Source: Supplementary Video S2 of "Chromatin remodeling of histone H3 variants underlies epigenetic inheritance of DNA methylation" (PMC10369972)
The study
The authors ask how DDM1, a Snf2-like remodeling ATPase needed for DNA methylation of heterochromatin and transposons, acts on nucleosomes containing different histone H3 and H2A variants, using genetics, ChIP-seq, cryo-EM, biochemistry and imaging.

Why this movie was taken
To follow DDM1 and a histone variant in living, cycling root-tip cells of Arabidopsis thaliana. Green is DDM1-GFP, a functional fusion; red is H3.3 (HTR5)-RFP, expressed from its own promoter. Both are shown merged in one panel, by live confocal microscopy. If this is Video S2, it covers the transition from G2 to M phase. There are 32 frames; the frame interval, total duration and scale are not given, and no clock or scale bar is evident in the frames provided.

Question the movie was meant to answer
Where are DDM1 and H3.3 in the cell as it moves through this part of the cell cycle, and does either distribution change?

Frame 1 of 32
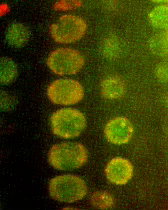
Dividing cells of the Arabidopsis root tip are stacked in files, each cell holding one nucleus in which DNA is wrapped around histones. H3.3, the variant marked by HTR5-RFP, can be deposited outside DNA replication and is known from other work to be enriched over transcribed genes [PMC3342937]. DDM1 uses ATP to remodel nucleosomes, which helps DNA methylation enzymes reach heterochromatin and transposons. In mitosis the chromatin condenses and the nuclear envelope breaks down, so the movie can test whether each protein stays on the chromosomes or leaves them.

Most cells here are in interphase. The six complete nuclei of the main file are rounded ovals that contain both proteins, and none shows condensed chromosomes. H3.3 is strongest in a peripheral shell, while DDM1-GFP is spread more evenly, so the centre is relatively richer in DDM1. That centre is probably the nucleolus, where chromatin is sparse, although out-of-focus signal could contribute to the DDM1 there. Most DDM1 is diffuse, but a few H3.3-bright spots also carry extra DDM1, most clearly one in the small, slightly blurred nucleus at the end of the neighbouring file; these may be heterochromatic chromocentres.

The balance differs between cells. Some outer nuclei show mainly DDM1. The nucleus cut off at the top of the main file is H3.3-rich but still holds DDM1. The outermost body shows almost only H3.3; it could be mitotic or newly divided chromatin that lacks DDM1, or a cell that expresses little. G2 cannot be assigned from one frame.

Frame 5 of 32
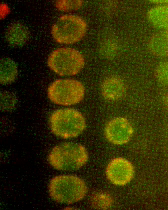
All the nuclei that can be followed stay in interphase. None has formed condensed chromosomes or lost its smooth outline, and H3.3 still lines the periphery around a relatively DDM1-rich interior. No cell has entered mitosis, although a nucleus late in G2 could look just like this.

The internal layout is stable. In the fifth nucleus of the main file, H3.3 is heaped toward the two ends and an H3.3-poor zone stays against the edge facing the sixth nucleus, as expected if a nucleolus lies near the envelope and excludes most chromatin. The small spots that carry both proteins also persist, in the fourth nucleus and in the upper of the two bright nuclei of the neighbouring file, so they are real structures and possibly chromocentres.

DDM1-GFP dims in nearly every cell, by about a fifth in several, while H3.3 falls less. A loss shared by cells in different files is more likely bleaching or focus drift than coordinated release. The cut-off nucleus at the top of the main file keeps both proteins. The outermost H3.3-rich body remains unresolved.

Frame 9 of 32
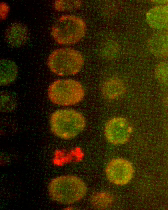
The fifth cell of the main file enters mitosis, and DDM1 leaves its chromatin while H3.3 stays. The H3.3 heaps at the nucleus's two ends sharpen into coarse clumps as DDM1-GFP fades; DDM1 reaches background within two frames, while the chromatin still fills most of the old nuclear area, and only afterwards do the chromosomes draw into a compact, lobed mass, probably prometaphase. H3.3 brightens as the same nucleosomes pack into less volume, as expected of a histone built into chromatin.

Neighbouring nuclei keep DDM1, so bleaching cannot explain the loss. Part of it goes into the cytoplasm: as the nucleus empties, a faint DDM1 haze appears on both flanks of the chromatin, peaking in frame 8, while cytoplasm beside the neighbouring nuclei keeps dimming. Envelope breakdown, which plant cells undergo in late prophase [PMC6527396], probably lets DDM1 spread through the larger cell volume, and mitotic modification might weaken its binding. Some degradation is not excluded. The DDM1-richer, H3.3-poor zone disappears too, consistent with nucleolar disassembly.

In hindsight, this nucleus was probably in late G2 or early prophase at frame 5. The outermost H3.3-rich body behaves the opposite way: it stays smooth and rounded, widens slightly, and gains DDM1 while its H3.3 and the other nuclei fade. It could be a young daughter nucleus taking DDM1 back, though it lies at the edge of view and a focus shift could contribute.

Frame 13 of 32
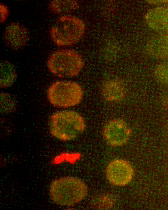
The mitotic cell aligns its chromosomes into a metaphase-like plate lying across the file. The two-lobed mass first shifts and opens small gaps, then flattens along the root axis while keeping most of its width, ending as a slightly tilted bar. That directional flattening fits congression better than further condensation alone: spindle microtubules, unlabelled here, probably attach to kinetochores and pull and push chromosomes to the midplane. A spindle running along the root would place the daughters in the same file, lengthening it.

H3.3 stays strong throughout the plate, while DDM1 shows no detectable return. Its absence therefore outlasts the initial release, and H3.3-containing nucleosomes alone are not enough to hold it there. The faint DDM1 haze beside the chromatin persists for the first frames of this interval and then sinks nearly to the level around neighbouring cells, as dilution and bleaching would produce; slow degradation could look the same.

The neighbouring nuclei stay in interphase. The one just above the plate shows a sharper H3.3-poor, probably nucleolar, pocket and patchier chromatin; early prophase is possible, but a small focus shift could look the same.

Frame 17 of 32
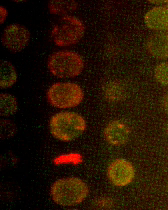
The dividing cell holds its chromosomes at metaphase. The plate loses the notch on its side facing the sixth nucleus early in the interval, as if the last chromosome arms were drawn into line, and then stays a slightly tilted bar with no gap along the root axis. Sister chromatids have therefore not visibly separated. The spindle checkpoint probably delays anaphase until every kinetochore is attached under tension, though the movie shows only the pause.

H3.3 remains strong on the plate and DDM1 stays undetectable, so exclusion lasts through alignment. DDM1-GFP also fades in the interphase nuclei, modestly beside the plate and by about half at the top of the file, probably from bleaching and slight focus drift, but they retain it, unlike the plate.

The nucleus just above keeps its smooth outline, H3.3-rich patches and probable nucleolar pocket, which weakens my suggestion of early prophase. The outermost H3.3-rich body keeps its rounded edge and still carries DDM1 at first; both markers then dim as it slips out of view or focus, so its later loss of DDM1 says nothing about the cell cycle.

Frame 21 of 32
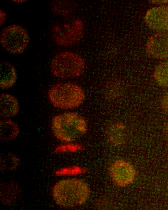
The dividing cell enters anaphase, splitting its single plate into two sister chromatid sets that move apart along the root axis. Separation begins within one frame of the last metaphase view and slows as the sets near the cell's ends. This abrupt, near-complete split fits separase cutting cohesin after the checkpoint is satisfied, with kinetochore fibres shortening and the spindle probably elongating.

Chromosome arms first lag toward the midzone, making both sets ragged; they are then drawn in, leaving narrow, parallel bars by late anaphase or very early telophase. No chromatin bridge is visible.

Both sets carry H3.3, so nucleosomes containing it pass to each daughter. DDM1 remains undetectable on them, so starting anaphase does not restore binding; nuclear import may have to resume first. Neither set has yet expanded into a rounded nucleus.

The first complete nucleus of the main file grows dim, and the H3.3-poor notch it has shown from the start opens wider. Its whole neighbourhood is losing signal while nuclei in another file sharpen, so focus drift is likelier than mitotic entry.

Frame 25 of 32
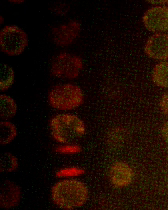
The dividing cell has finished pulling its chromosomes apart and is in telophase, packing each daughter set into one compact mass. The sets stay the same distance apart throughout, so poleward movement has ended. Each loses the lumps that marked separate chromosome groups and gradually shortens by about a tenth across the file, becoming a smooth, lens-shaped body. Chromosomes are probably clustering so that one envelope can enclose each set, though slight defocus could add to the smoothing. In plant cells generally, the phragmoplast builds the cell plate between the sets at this stage; neither is labelled here.

Both sets keep strong H3.3, while DDM1 remains undetectable. Neither has swelled into a rounded nucleus, so import and decondensation may not yet have progressed enough for DDM1 to return. DDM1-GFP keeps fading in interphase nuclei too, probably through bleaching and focus drift, so a weak return could be missed. The adjacent nuclei in the file still show it, however, which makes the contrast meaningful.

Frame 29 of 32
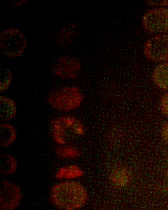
The dividing cell is moving from packing its daughter chromosome sets to re-forming nuclei. The set beside the sixth nucleus thickens steadily along the root axis by about a third while keeping its width across the file, turning the thin lens into a dome. Its poleward face stays flat and most growth is toward the midzone, where trailing chromosome arms would lie. The other set also thickens and shifts toward the midzone, so the gap between the sisters narrows by about a third, but its blur and strong dimming suggest that it is also leaving focus. Early decondensation and envelope reassembly probably drive this swelling, though neither set is yet a rounded nucleus.

H3.3 remains on both sets. On the dome-shaped one it is weaker at each point but its summed signal hardly changes, as expected if the same chromatin is spreading rather than losing histone. DDM1 is still indistinct at first; by the last two frames a faint excess may be appearing over the dome even as H3.3 weakens, but it is close to the noise.

The nucleus just above grows patchier, with less DDM1 relative to H3.3, resembling the dividing cell's early prophase. Nuclei farther up the file fade too, so focus drift and bleaching could explain this.

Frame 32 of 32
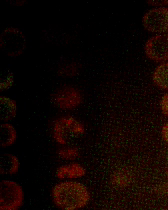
The daughter chromosome sets continue toward nuclear re-formation, but the movie ends before either becomes a round interphase nucleus. The set beside the sixth nucleus thickens a little more along the root axis, and the gap to its sister keeps narrowing. Its dome becomes a two-lobed body with rounded ends and a shallow dip facing the midzone, while H3.3 weakens and turns uneven. Chromatin is probably loosening at different rates along its length, though focus drift may contribute. The sister set mostly fades along with the nuclei above it, so its dimming says little about either protein.

DDM1 now appears to be returning weakly to the dome-shaped set. A faint DDM1 patch fills its outline and is separated from the sixth nucleus by a dark gap; it holds while H3.3 and every interphase nucleus dim, reaching roughly two-fifths of the sixth nucleus's DDM1 level above cytoplasm. Nuclear import resuming after envelope reassembly would explain this, with binding to chromatin following, but the signal is too weak to say whether it is bound. Across this division, then, DDM1 leaves at mitotic entry, stays away through anaphase and begins to come back as chromatin loosens, while H3.3 stays and is inherited by both daughters.

The nucleus just above keeps its outline and probable nucleolar pocket, and its patches soften, making my suggestion of prophase unlikely.

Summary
Arabidopsis root-tip cells keep DDM1 in the nucleus during interphase, alongside chromatin containing H3.3. In frames 1–5 the fifth cell of the main file has a smooth nucleus, with H3.3 strongest near its edge and DDM1 more evenly spread. Between frames 5 and 9 it enters mitosis: H3.3 chromatin clumps, DDM1 drops to background within two frames, and the chromosomes then compact into a lobed mass. A faint DDM1 haze rises in that cell's cytoplasm at frames 7–10, so at least part of it disperses, probably through envelope breakdown, while H3.3 stays because it is built into nucleosomes.

Chromosomes align by about frame 13 and hold a metaphase plate through frame 17. Sister chromatids separate between frames 17 and 21, probably after cohesin cleavage, and the sets compact by frame 25. From then to frame 32 the set beside the sixth nucleus thickens and loosens and the gap to its sister narrows, consistent with early nuclear re-formation; a weak DDM1 signal returns to it in the last frames. No round daughter nucleus forms. The neighbouring nuclei of the main file remain in interphase. Both markers fade, probably through bleaching and focus drift. Frame interval is unknown, so no durations follow.

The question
The movie answers this clearly for mitotic entry. DDM1 and H3.3 share interphase nuclei (frames 1–5), then separate: DDM1 is lost from condensing chromatin by frame 8 and stays undetectable on the metaphase plate (frames 13–17) and the separating and compacting sets (frames 18–25). H3.3 changes shape with the chromosomes but remains on them and passes to both daughters. Neighbours that keep DDM1 argue against bleaching as the cause.

For mitotic exit the answer is weaker. DDM1 rises over one daughter set at about frames 28–32, against the general fading; the other set is out of focus. The companion movie of M to G1 shows the same order more clearly: the cytoplasm of a mitotic cell is richer in DDM1 than that of a non-dividing neighbour, and daughter nuclei refill as they round up. G2 cannot be identified without a cell-cycle marker, some degradation of DDM1 is not excluded, and only one division is followed here.

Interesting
1. DDM1 falls to background before chromosomes fully compact (frames 6–9). Compaction may therefore not be what expels it; envelope breakdown or mitotic phosphorylation could be. I am fairly sure of the order, not the cause. Imaging an envelope marker at faster intervals, and phosphosite mutants of DDM1, would test this.

2. A daughter set starts to thicken (frames 25–28) before DDM1 clearly exceeds bleed-through (frames 28–32), so chromatin may begin loosening before DDM1 resumes work. Confidence is moderate: the companion movie agrees, but the signal here is weak. Following cells into G1 with a nuclear-import reporter, in z-stacks at lower laser dose, would test it.

3. The outermost H3.3-rich body, smooth and rounded, gains DDM1 through about frame 14 while other nuclei bleach. It could be a young daughter nucleus refilling with DDM1, as the dividing cell begins to do later. Confidence is low, since it lies at the edge of view and may be moving into focus. Filming such cells from their division onward would settle it.

